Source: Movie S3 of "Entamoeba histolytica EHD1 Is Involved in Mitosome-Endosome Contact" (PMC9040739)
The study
The authors examine EHD1, an Eps15 homology (EH) domain-containing protein of this anaerobic amoeba. Members of this protein family act in endocytic processes in other organisms. The authors express tagged EHD1 in trophozoites, the motile feeding stage, and image it in fixed and live cells, including cells given different substrates to take up.

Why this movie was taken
It is part of the endocytosis assays. Live trophozoites expressing GFP-EHD1 (green) were allowed to attach to a glass-bottom dish, and the medium was replaced with one containing RITC-dextran (red, 70 kDa, 2 mg/mL), a fluid-phase marker for bulk endocytosis and macropinocytosis. Imaging began immediately after the dextran was added, on a confocal microscope at 35°C. Single panel, both channels overlaid; 100 frames. The frame interval is not stated; the paper says only that chases lasted up to 30 min. Scale bar 5 µm according to the caption.

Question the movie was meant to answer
Where is GFP-EHD1 in living trophozoites during dextran uptake, and does its distribution change over time in relation to dextran-containing compartments?

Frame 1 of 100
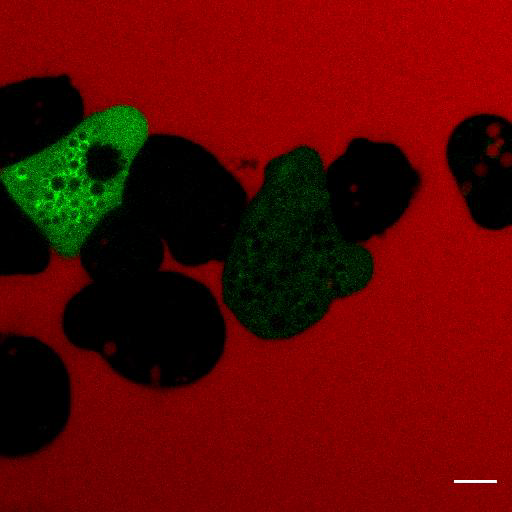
Entamoeba trophozoites feed by pinching off gulps of surrounding fluid, which then mature, fuse and recycle membrane through a crowded population of vacuoles. EHD proteins in other organisms are dynamin-like ATPases that assemble on curved membranes and help remodel or sever them, so the experiment asks whether GFP-EHD1 joins compartments carrying newly swallowed RITC-dextran, and at what stage. Because dextran this large should not cross intact membrane, it marks the medium and any compartment that has received fluid from it.

Uptake has already begun: several cells without detectable GFP hold small dextran-filled vesicles, some near the surface, and the cell at the far edge holds a cluster of larger ones. Expression is very uneven, as is common with plasmid-borne transgenes in this amoeba. In the brightest cell, GFP-EHD1 fills the cytosol and is concentrated around some vacuoles as rims and bright patches, suggesting a soluble pool alongside a membrane-bound one. Most of those vacuoles lack visible dextran, so they probably predate the label or have not yet received it. The large excluded body is either the nucleus or a big vacuole. The dimmer expresser shows mainly diffuse GFP-EHD1, with vacuole-free cytoplasm in its blunt protrusions, probably pseudopods.

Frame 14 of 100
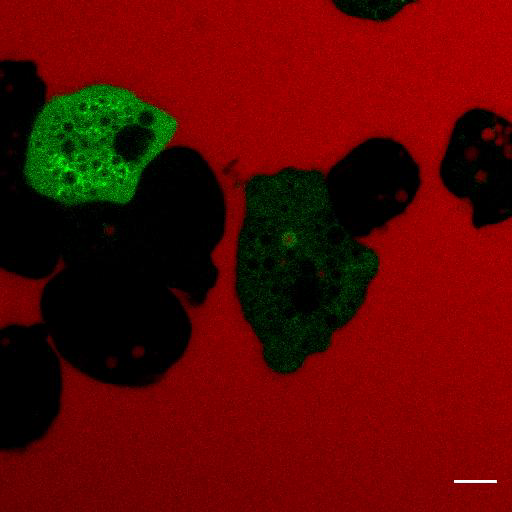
GFP-EHD1 now clearly surrounds a dextran-carrying compartment, so its membrane-bound pool includes vesicles that have received fluid since labelling. In the dimmer expresser, a diffuse GFP patch appears deep in the cytoplasm about midway through the interval, then resolves into a rim around a dextran-filled lumen. This could be EHD1 assembling on a maturing or fusing macropinosome, but an already coated vesicle drifting into the optical section would look the same, its cap seen before its middle. Smaller dextran spots in this cell lack obvious rims, hinting that EHD1 marks only some compartments or stages. A very weak expresser below the bright cell also shows faint GFP around a dextran vesicle.

The brightest cell rounds up, and its EHD1 rims and patches rearrange around vacuoles that still lack clear dextran, so not all EHD1 binding can be tied to newly swallowed fluid. A GFP-negative neighbour completes a gulp: two membrane folds stand around a notch of medium at frame 9 and have met by frame 10, enclosing a dextran slit that fades by frame 14. Cup closure is thus a step of about one frame here.

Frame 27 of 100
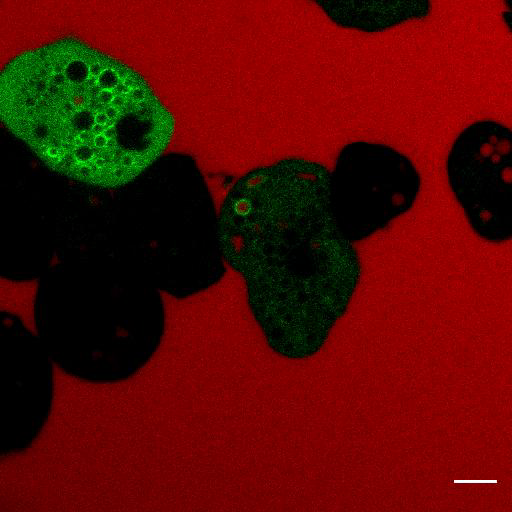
The dimmer expresser is drinking actively at a new advancing lobe, and the gulps caught closing there carry no EHD1 coat. On the cell's side, a fold of membrane curls out by frame 22 and has sealed off a pocket of medium by frame 23. Through frame 27, GFP-EHD1 around that pocket is no brighter than the cytosol. At the lobe's front, a second indentation open to the medium is enclosed by frame 27, again without a clear rim. Tagged EHD1 therefore does not detectably concentrate on these cups or on the youngest pockets. A slit present since frame 16 may differ, because faint GFP edges it by frames 26-27.

The round vesicle coated earlier keeps its EHD1, and its rim becomes crisper as it travels into the lobe, probably carried by cytoplasmic flow. Such persistence argues against a coat used only briefly for scission at the surface.

The brightest cell pushes out a broad, vacuole-free protrusion while EHD1 rings sharpen around dextran-free vacuoles. Larger vacuoles also appear, through fusion, swelling or movement into the optical section. Its first clear dextran vesicle lacks a distinct rim, so abundant EHD1 alone does not ensure coating.

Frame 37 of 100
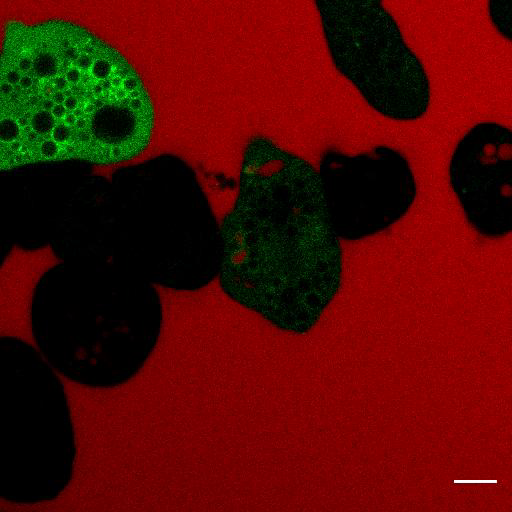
A macropinosome that sealed earlier begins to gather EHD1 while new gulps still form without it. In the dimmer expresser, the pocket closed along the cell's side stretches, then appears as two neighbouring parts, possibly splitting. The GFP along its edge rises from below or near cytosol level at frame 31 to about 1.5 times it by frames 36-37. Its dextran lumen was no smaller at frames 34-36 than before, so thinning of the pocket does not easily explain the gain.

In a fresh pseudopod of the same cell, an elongated dextran pocket appears and enlarges with only cytosol-level GFP around most of its edge. By the end, a GFP-EHD1 patch with some dextran signal sits against one end. This could be local recruitment, or a small coated vesicle docking or drifting alongside. A further dextran slit appears under the side membrane from frame 32. The earlier round coated vesicle shrinks to a GFP-filled disc, then a faint patch, and disappears. That sequence fits its cap leaving the optical section, though coat loss remains possible.

The GFP-negative neighbour raises curling membrane folds that trap medium, so cup formation proceeds without detectable tagged EHD1; untagged EHD1 is invisible here. The brightest cell's coated vacuoles still carry little dextran.

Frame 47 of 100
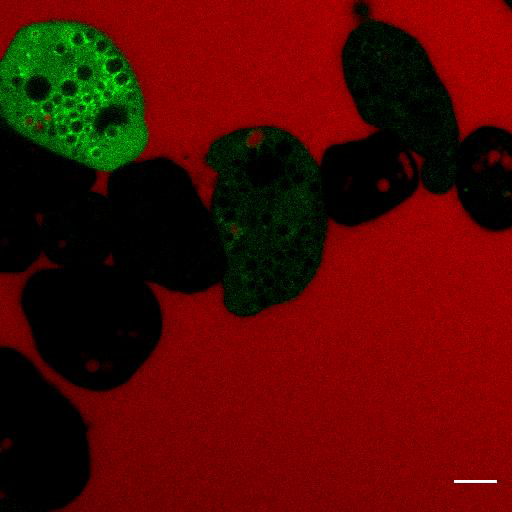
One macropinosome in the dimmer expresser has now acquired a distinct EHD1 coat after closing. The older side pocket is again mostly a single compartment, so its apparent split was not clearly lasting. GFP-EHD1 along its edge climbs to about twice the cytosol level and forms a clear rim around an elongated, dextran-filled lumen at frames 45-46. The lumen is then about as large as when the pocket was bare, and the pocket has stayed in view since it sealed at frame 23. Recruitment as it matures therefore explains the rim better than a coated vesicle drifting in. By frame 47 it is small, with a GFP patch around and beside it, through contraction or tilting.

The large pseudopod pocket elongates, turns and contracts to a compact body, as expected if it loses fluid or membrane, and only late does faint GFP mottle its edge. The patch touching it at frame 37 is gone two frames later, which weakens the case for stable recruitment there.

The brightest cell now holds a small cluster of dextran vesicles amid EHD1-rich membranes, but its sharpest rings still enclose dextran-free vacuoles. Its GFP-negative neighbour gains a rounded dextran vesicle and a curved pocket under its surface. A weak expresser squeezes between cells behind a blunt pseudopod.

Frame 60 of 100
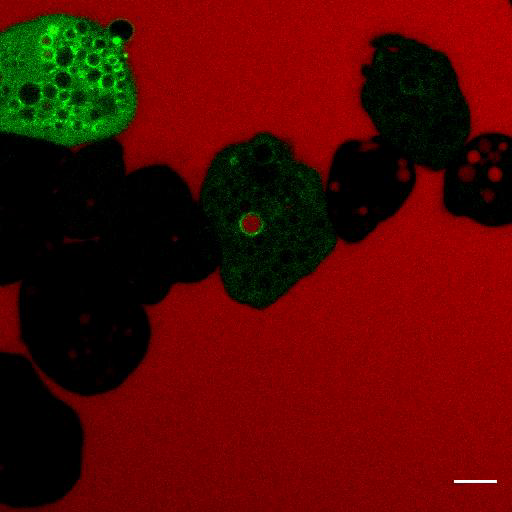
GFP-EHD1 now strongly coats fluid-filled compartments in both clear expressers. In the dimmer one, the already coated side macropinosome passes through a stage of mixed GFP and faint dextran, then shows a crisp ring around a round lumen by frames 57-60. Its position changes little from frame to frame, so it is probably the same compartment. An uncoated dextran vesicle presses against it at frames 53-57 and is no longer separate by frame 59; fusion would explain this, as would movement out of the section. The front macropinosome gains only a weak, broken GFP edge, about 1.5 times cytosol at frames 51-56, before its outline is lost. Loading thus differs between gulps.

In the brightest cell, a sharp EHD1 ring surrounds dextran by frame 51, and two such vesicles lie beside an EHD1 patch at the end. Its EHD1 membranes therefore do join the fluid pathway. A dextran-excluding sphere about 2.4 µm across comes into focus just off its surface from frame 54. It carries a thin GFP rim, and an EHD1 patch sits at the junction from frame 58. A vacuole ballooning outward or a bleb is more likely than debris.

The GFP-negative neighbour's curved pocket rounds into adjoining vesicles while new folds trap medium. The weak expresser retracts its pseudopod, ruffles at the opposite end and shows a GFP ring around a dextran-free vacuole.

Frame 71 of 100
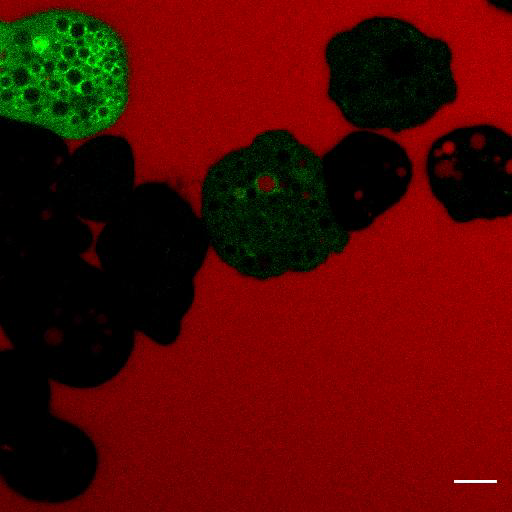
GFP-EHD1 stays on a dextran-filled macropinosome in the dimmer expresser, so the coat outlasts its first appearance by many frames. The ring weakens by about a quarter from frame 60 but remains above cytosol all the way round. At frames 64-68 a lump of EHD1 bulges from one side, then the ring looks closed again by frame 70. The lump could be an EHD1-rich domain, or a small vesicle docking or budding. The dextran lumen also narrows by frames 65-67 and then broadens, which fits the vesicle shifting through the optical section better than emptying and refilling. A separate GFP patch nearby holds a trace of dextran by frame 69. Smaller dextran vesicles still lack clear rims, so coating remains selective.

The brightest cell loses the surface sphere by frame 64. The EHD1 patch at its base spreads inward and fades by about frame 66, while a different EHD1-rich patch persists where the coated dextran vesicles had been. Most of its coated vacuoles remain dextran-free.

The weak expresser briefly holds medium in a ruffle with faint GFP, then draws in its extensions and rounds up apart from its neighbour. In the far-edge cell, dextran vesicles cluster around a larger, paler compartment, perhaps fusing and diluting their contents. A fleeting GFP speck there suggests it may express a trace of EHD1 after all.

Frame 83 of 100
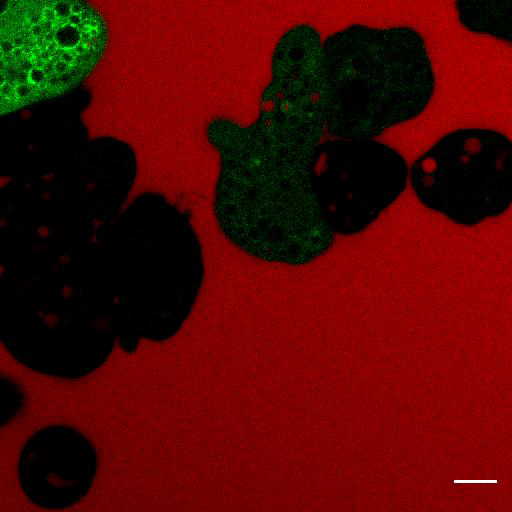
The dimmer expresser carries a second EHD1-coated compartment of its own. The GFP patch beside its large macropinosome resolves by frame 73 into a small ring around dextran, so that patch was probably a separate vesicle seen cap-first; whether it had budded from the larger one is unknown. The small ring persists to frame 79 with dextran spots touching it, possibly docking or fusing. The large macropinosome narrows by frame 75 and is gone by frame 77, leaving faint mottling. Its ring is still present in the last frames before that, so departure from the optical section is more plausible than gradual coat loss, though fragmentation is possible.

The cell drives a long pseudopod along the weak expresser, and several dextran vesicles gather at its base, probably carried by cytoplasmic flow. Only one has a clear GFP-EHD1 rim, so coating remains selective. A rounded, vacuole-free protrusion, bleb-like at frame 80, also joins the flank and broadens, carrying only diffuse EHD1.

A dextran slit at the GFP-negative neighbour's edge widens into a pocket inside it, suggesting a gulp of medium trapped at the contact. In the brightest cell, the EHD1-rich patch is lost by frame 75, and a large dextran-free vacuole appears with little coat.

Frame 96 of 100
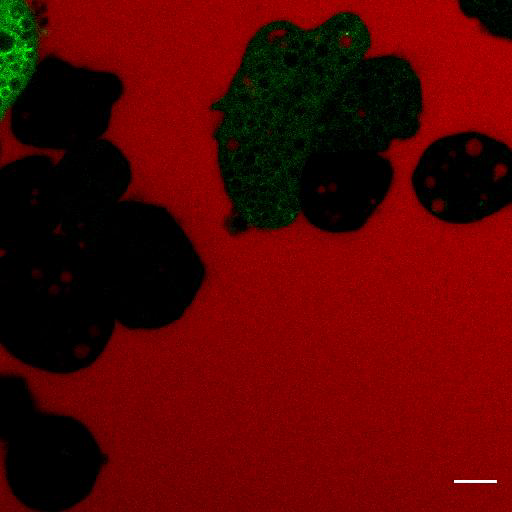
The dimmer expresser crawls forward while continuing to drink. Its long pseudopod broadens into a two-lobed front as cytoplasm flows in, and its rear draws up, leaving a knob that is probably a uroid, where amoebae gather trailing membrane. A large dextran compartment with GFP-EHD1 around it appears at frame 88, is clearly rimmed at 89, becomes a small mixed patch by frame 92 and is almost gone by 94. That rapid sequence fits passage through the optical section better than a complete coating cycle.

At the front, a curved dextran pocket lies just under the membrane without a distinct rim, consistent with EHD1 loading after closure. A vesicle in the other lobe carries mainly a bright EHD1 spot, perhaps a membrane domain or an attached vesicle. Near the rear, EHD1 patches resolve into tiny, apparently dextran-free rings, then fade. The weak expresser also shows an EHD1 ring around a dextran-free vacuole at frames 94-96, so such coating is not confined to the strongest expresser.

The GFP-negative neighbour's contact pocket narrows and disappears, leaving small round vesicles. The far-edge cell's dextran compartments mostly lack obvious rims, though recurring GFP specks, and faint GFP around one compartment by frame 96, strengthen the case for trace expression.

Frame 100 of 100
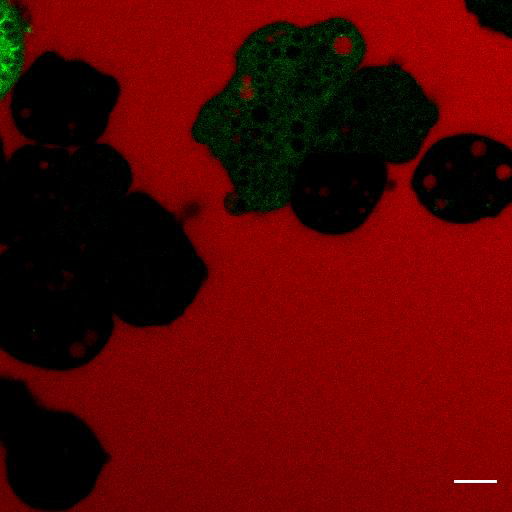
The dimmer expresser opens a new front on its flank and apparently takes a gulp there. Two small projections border a notch of medium through frame 97; by frame 98 the flank has bulged around an irregular dextran pocket, as if the projections had met and sealed. The pocket has no distinct GFP-EHD1 rim, and by frame 100 only small spots remain, through breakup or movement out of the optical section, while the flank broadens into a pseudopod.

The vesicle in the front lobe enlarges while its bright EHD1 spot fades, leaving a weak, uneven GFP edge stronger on one side. Size alone therefore does not bring a full coat. Fluid delivery or a deeper cut through it could explain the growth. The curved front pocket shrinks to fragments. Between them and the flank, a mixed GFP-dextran patch becomes two dextran-rich parts, perhaps vesicles joining or separating.

The movie ends with EHD1 selective: seldom obvious on fresh gulps, present on some later dextran compartments and many dextran-free vacuoles. The side pocket followed from its closure at frame 23 to a clear rim at frames 45-46 is the best evidence that EHD1 comes after closure, but it is a single case.

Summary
*Entamoeba* trophozoites swallow medium in membrane folds, then sort the fluid through a crowded vacuole population. The frame interval is not stated, so times are frame numbers. Uptake is under way at frame 1 and continues throughout, including in cells without detectable GFP-EHD1. In the dimmer expresser, GFP-EHD1 is mostly diffuse at first, then rings one dextran vesicle by frame 14 and remains on it at frame 27. Fresh pockets (frames 23-37 and 96-100) mostly lack clear rims. One pocket can be followed from open cup (frame 22) through closure (23) and a bare stage (to about 31) to a clear EHD1 rim (45-46). It probably becomes the large macropinosome crisply ringed at frame 60, which keeps its ring until it leaves view at 77. A smaller coated vesicle appears beside it by 73, and another coated compartment at 88-89. In the brightest cell, EHD1 rims many dextran-free vacuoles from the start and surrounds dextran by frame 51. The simplest reading is selective recruitment to maturing endocytic membranes after closure, with a large soluble pool remaining.

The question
Largely answered for location, partly for timing. GFP-EHD1 is in the cytosol and on vacuole membranes, including some carrying dextran: frames 14, 27, 46, 51 and 60 show clear rims around dextran. Its distribution also changes. Around the followed pocket, edge GFP rises from below or near cytosol level (frames 23-31) to about 1.5 times it (36-37) and twice it (45-46), while the lumen is of similar size before and after. This supports recruitment after closure. A pocket in the paper's transferrin movie likewise seals with little rim and is ringed later. However, this is one well-followed case here; another macropinosome gained only a weak edge before vanishing. Coat loss was not separable from movement out of the optical section, so coat lifetime remains unknown. Faint rims could be missed, and the movie does not test function.

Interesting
First, many EHD1-coated vacuoles in the brightest cell stay dextran-free (frames 1-83), and weak expressers show such rings too (frames 58-60 and 94-96), so strong overexpression is not the whole cause. They may predate the label or belong to another pathway. Preloading with a differently labelled dextran, tagging EHD1 at native levels and adding compartment markers would separate these.

Second, an EHD1 lump bulges from the coated macropinosome (frames 64-68) while its ring weakens but stays complete, and a small coated vesicle lies nearby by frame 73. The lump might mark a budding or docking site. I have low to moderate confidence, as a shifting section could mimic this. Fast volumetric imaging, alongside an ATPase-defective EHD1, would test it.

Third, a dextran-excluding sphere about 2.4 µm across, with a thin GFP rim, comes into view at the brightest cell's surface (frames 54-63), and a strong EHD1 patch forms at the junction (58-64). The rim makes debris unlikely; a ballooning vacuole or a bleb is plausible. My confidence is low to moderate. Imaging with a membrane dye and a preloaded vacuole marker would distinguish these, and repeated events would show whether EHD1 accompanies them.

